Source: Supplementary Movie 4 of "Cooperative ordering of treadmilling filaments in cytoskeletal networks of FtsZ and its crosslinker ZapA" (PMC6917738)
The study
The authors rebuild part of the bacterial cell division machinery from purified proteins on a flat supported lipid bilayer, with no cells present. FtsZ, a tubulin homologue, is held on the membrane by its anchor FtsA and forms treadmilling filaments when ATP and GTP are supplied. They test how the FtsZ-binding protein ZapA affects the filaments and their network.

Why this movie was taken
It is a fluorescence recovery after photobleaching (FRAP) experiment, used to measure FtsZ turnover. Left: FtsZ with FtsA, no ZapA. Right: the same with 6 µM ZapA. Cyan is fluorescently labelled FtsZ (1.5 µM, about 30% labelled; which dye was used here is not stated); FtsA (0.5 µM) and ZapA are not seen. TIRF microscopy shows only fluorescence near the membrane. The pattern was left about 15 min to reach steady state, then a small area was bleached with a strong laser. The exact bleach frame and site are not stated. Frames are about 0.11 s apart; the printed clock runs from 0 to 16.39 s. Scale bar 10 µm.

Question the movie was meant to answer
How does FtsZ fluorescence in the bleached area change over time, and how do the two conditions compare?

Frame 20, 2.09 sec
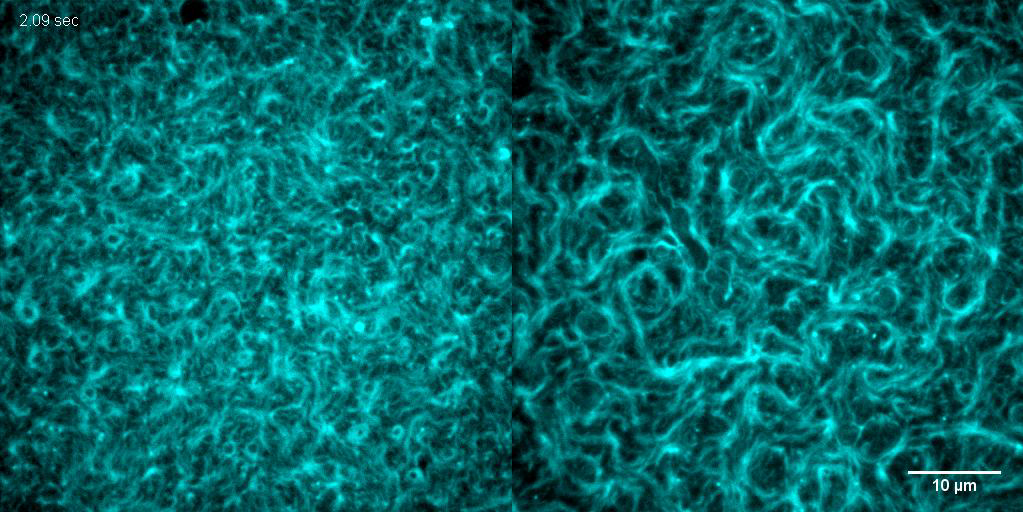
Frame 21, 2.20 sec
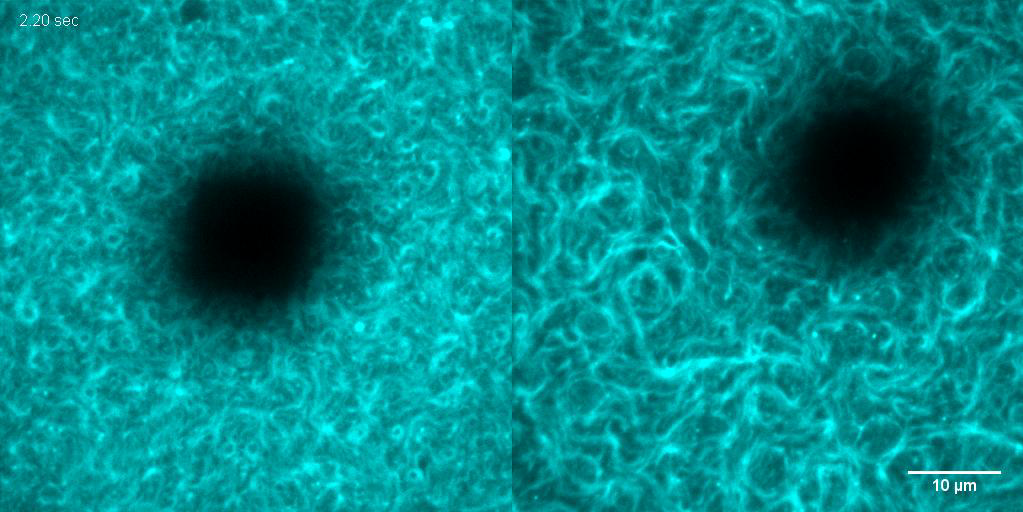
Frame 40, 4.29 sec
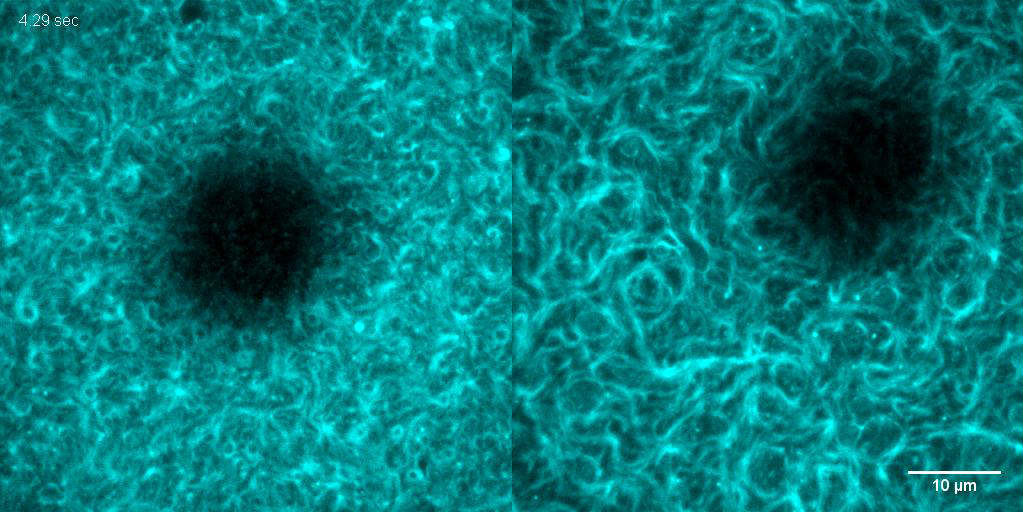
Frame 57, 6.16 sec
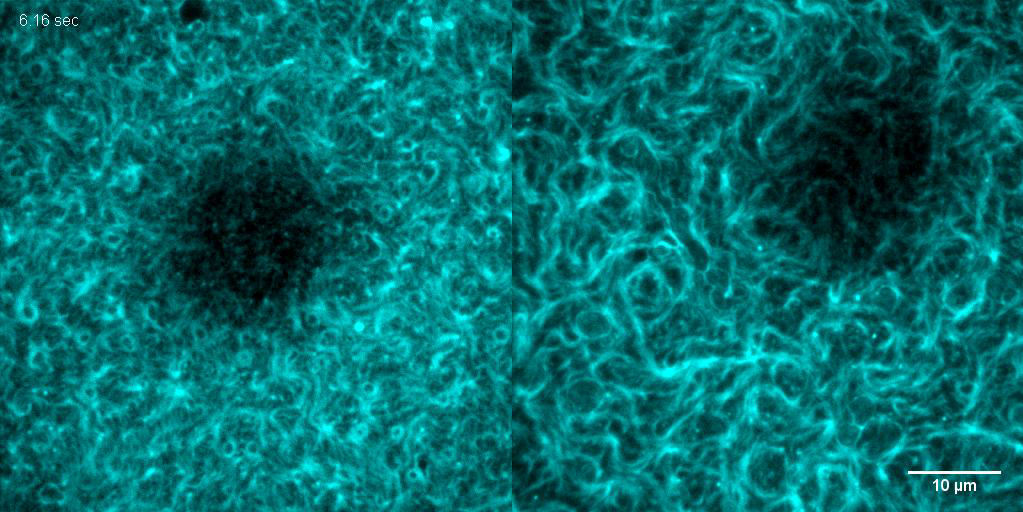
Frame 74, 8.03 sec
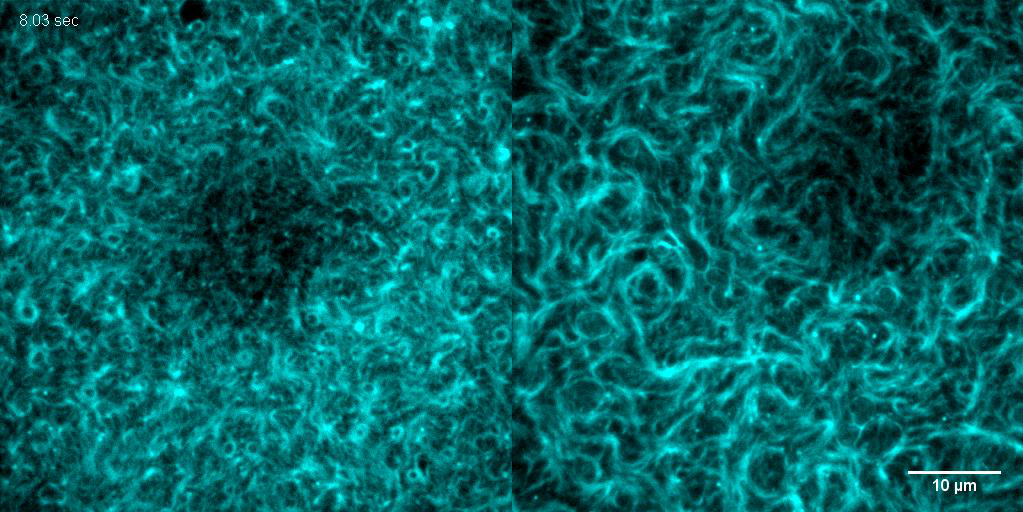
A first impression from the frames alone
New FtsZ first appears as separate specks without ZapA but as curved strands with ZapA. The first resolvable returning signal is point-like without ZapA, and the specks hold position for seconds. With ZapA it follows bundle paths. The specks may simply be the densest points of a fine mesh. They could also be preferred sites of subunit addition, such as clustered growing ends, nucleation sites or FtsA-rich spots, while ZapA spreads growing ends along bundles. The second reading would make the early recovery a map of where FtsZ joins.

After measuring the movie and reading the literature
Bleached FtsZ returns along the old mesh
In one bleached patch without ZapA and one with it, fresh FtsZ came back mainly where the network was already dense, so it looked dotty in the fine mesh and streaky in the bundles, and the movie gives no good evidence of special joining sites.

FtsZ filaments treadmill: subunits join at one end, stay still, and leave at the other. After bleaching, bright subunits arrive from solution, so returning light should lie on existing filaments. Does its dotted look without ZapA and stranded look with ZapA reveal special joining places? The tests that would decide (repeated bleaching, labelled FtsA) cannot be run here, and there is one bleach per condition.

The returning pattern is real: odd and even frames agree at r of at least 0.92 from frame 27. The display misleads, since every frame is stretched separately, so I rescaled with the unbleached area. Early left pieces are rounder than right (1.57 v 2.03, p=0.001 at frames 34-38), but the same areas differed before bleaching (1.64 v 2.91, p=0.003). Both panels contain peaks (26 and 30), and in Fig. 6a the ZapA patch also looks grainy at 3 s. Specks hold position only roughly: 5 of 10 strong peaks in each panel moved 0.11 um or less in four seconds.

Recovery mostly redraws the old network. About 24 of 26 left peaks and 30 of 30 right peaks sit on pixels brighter than the core median before bleaching. Correlation with the pre-bleach image is 0.65 and 0.75 about 1.5 s after the bleach; shifted maps give zero. Random subsampling of the old image lowers strand coherence about as far as seen.

Several measurements go against a simple reading. Recovery is not uniform relative to the old image: unbleached areas keep r of 0.94-0.97. A reproducible leftover exists in both conditions and fades over about ten seconds, close to FtsZ turnover. It relates weakly to places brightening before the bleach (0.16 and 0.24; nulls near 0), but unbleached areas show this link more strongly (0.30, 0.37), so it does not prove addition at ends. Neither of my simulations reproduces correlation, contrast and skew together. The left bright tail (skew 0.88, largely six specks) exceeds both, though it is about 1.4 standard deviations from late unbleached left discs, an imperfect match.

ZapA spreading growing ends is not supported: growing-end spots have elongation 1.63 and 1.62 in Movies 2 and 3, and two-second change maps in unbleached areas of this movie give 1.68 and 1.66.

The paper shows the snapshots but plots only the mean. Seen: in two patches, recovery follows the old network. Inferred: ordinary turnover with counting noise. Untested: why a few left points exceed it.

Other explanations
1. Fixed preferred sites without ZapA (nucleation sites, FtsA-rich spots, clustered ends), about 7%. FOR: recovery is reproducibly uneven beyond the pre-bleach pattern; left bright tail (skew 0.88), above both simulations; 3 of the ten strongest left specks had pre-bleach z of 0.5-1.0 or less. AGAINST: about 24 of 26 left peaks lie on brighter-than-median mesh; the leftover falls to 0.28 by frame 150 (0.36 with ZapA), so any site is not long-lasting. Not excluded: one bleach, no FtsA channel.
2. ZapA spreads growing ends along bundles, about 4%. FOR: recovered right core is more strand-like than left (coherence 0.476 v 0.343), and a little above most subsamples. AGAINST: pre-bleach it was already so (0.602 v 0.432). Growing-end spots have elongation 1.63 without and 1.62 with ZapA, length 6.0 v 5.3 px (10 frames sampled, one movie each), and 2-s change maps in the unbleached area have elongation 1.68 (25 discs) v 1.66 (35 discs), coherence 0.32 v 0.33.
3. Adsorbed aggregates as a few brightest left specks, about 6%. FOR: one speck (234,286) is well above its pre-bleach level. AGAINST: traces of the ten strongest rise smoothly.
4. Camera or compression noise, about 3%. AGAINST: odd/even r at least 0.92. FOR: block edges are visible in frames 22-24, and compression error can persist between frames, so the odd/even test does not fully exclude it.

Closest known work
Nearest opened: PMC6917738 (source): same movie; reports mean recovery, and growing-end spots in both conditions. Left over as new: only that the recovery pattern, measured here, tracks the pre-bleach network (two patches).
PMC5979038 (opened by search words): FtsZ-YFP-mts on bilayers; single subunits as spots, residence time 11.5 s, treadmilling inferred; no ZapA, no map of recovery in the passages read.
PMC9098913 (opened by search words): same assay family; bleaching recovery of FtsA and residence times; no FtsZ recovery map in the passages read.
PMC11473364 (search abstract only): treadmilling filaments appear motile while individual proteins stay static, which fits near-stationary specks.
PMC5539652 (search abstract only): single-molecule speckle microscopy; sparse new label in a polymer is seen as stationary spots.
PMC12305204 (search abstract only): mottled label along actin filaments, with simulations of binding; a related case.

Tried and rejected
Raw grey values: rejected, each frame is contrast-stretched. Counting specks as single molecules: rejected, smooth traces and rescaled 8-bit video. Drift: 0.15 px or less. Simulations of independent molecules and of treadmilling ends: neither fits all three measures, so no density or mechanism is claimed. Movie 8 as control: it is ZapA, already punctate before the bleach. Component elongation alone: only about 20-30 pieces per core and threshold-dependent, so coherence was added. Not run: a matched null for the left skew with the same filter and time (the disc value in a check is from late frames and a different disc size), and speck tracking with a tighter window. Correction to my first draft: 'most specks move 1 px or less' is really 5 of 10 in each panel. Literature: six searches found no map of FtsZ recovery; weak evidence of absence.

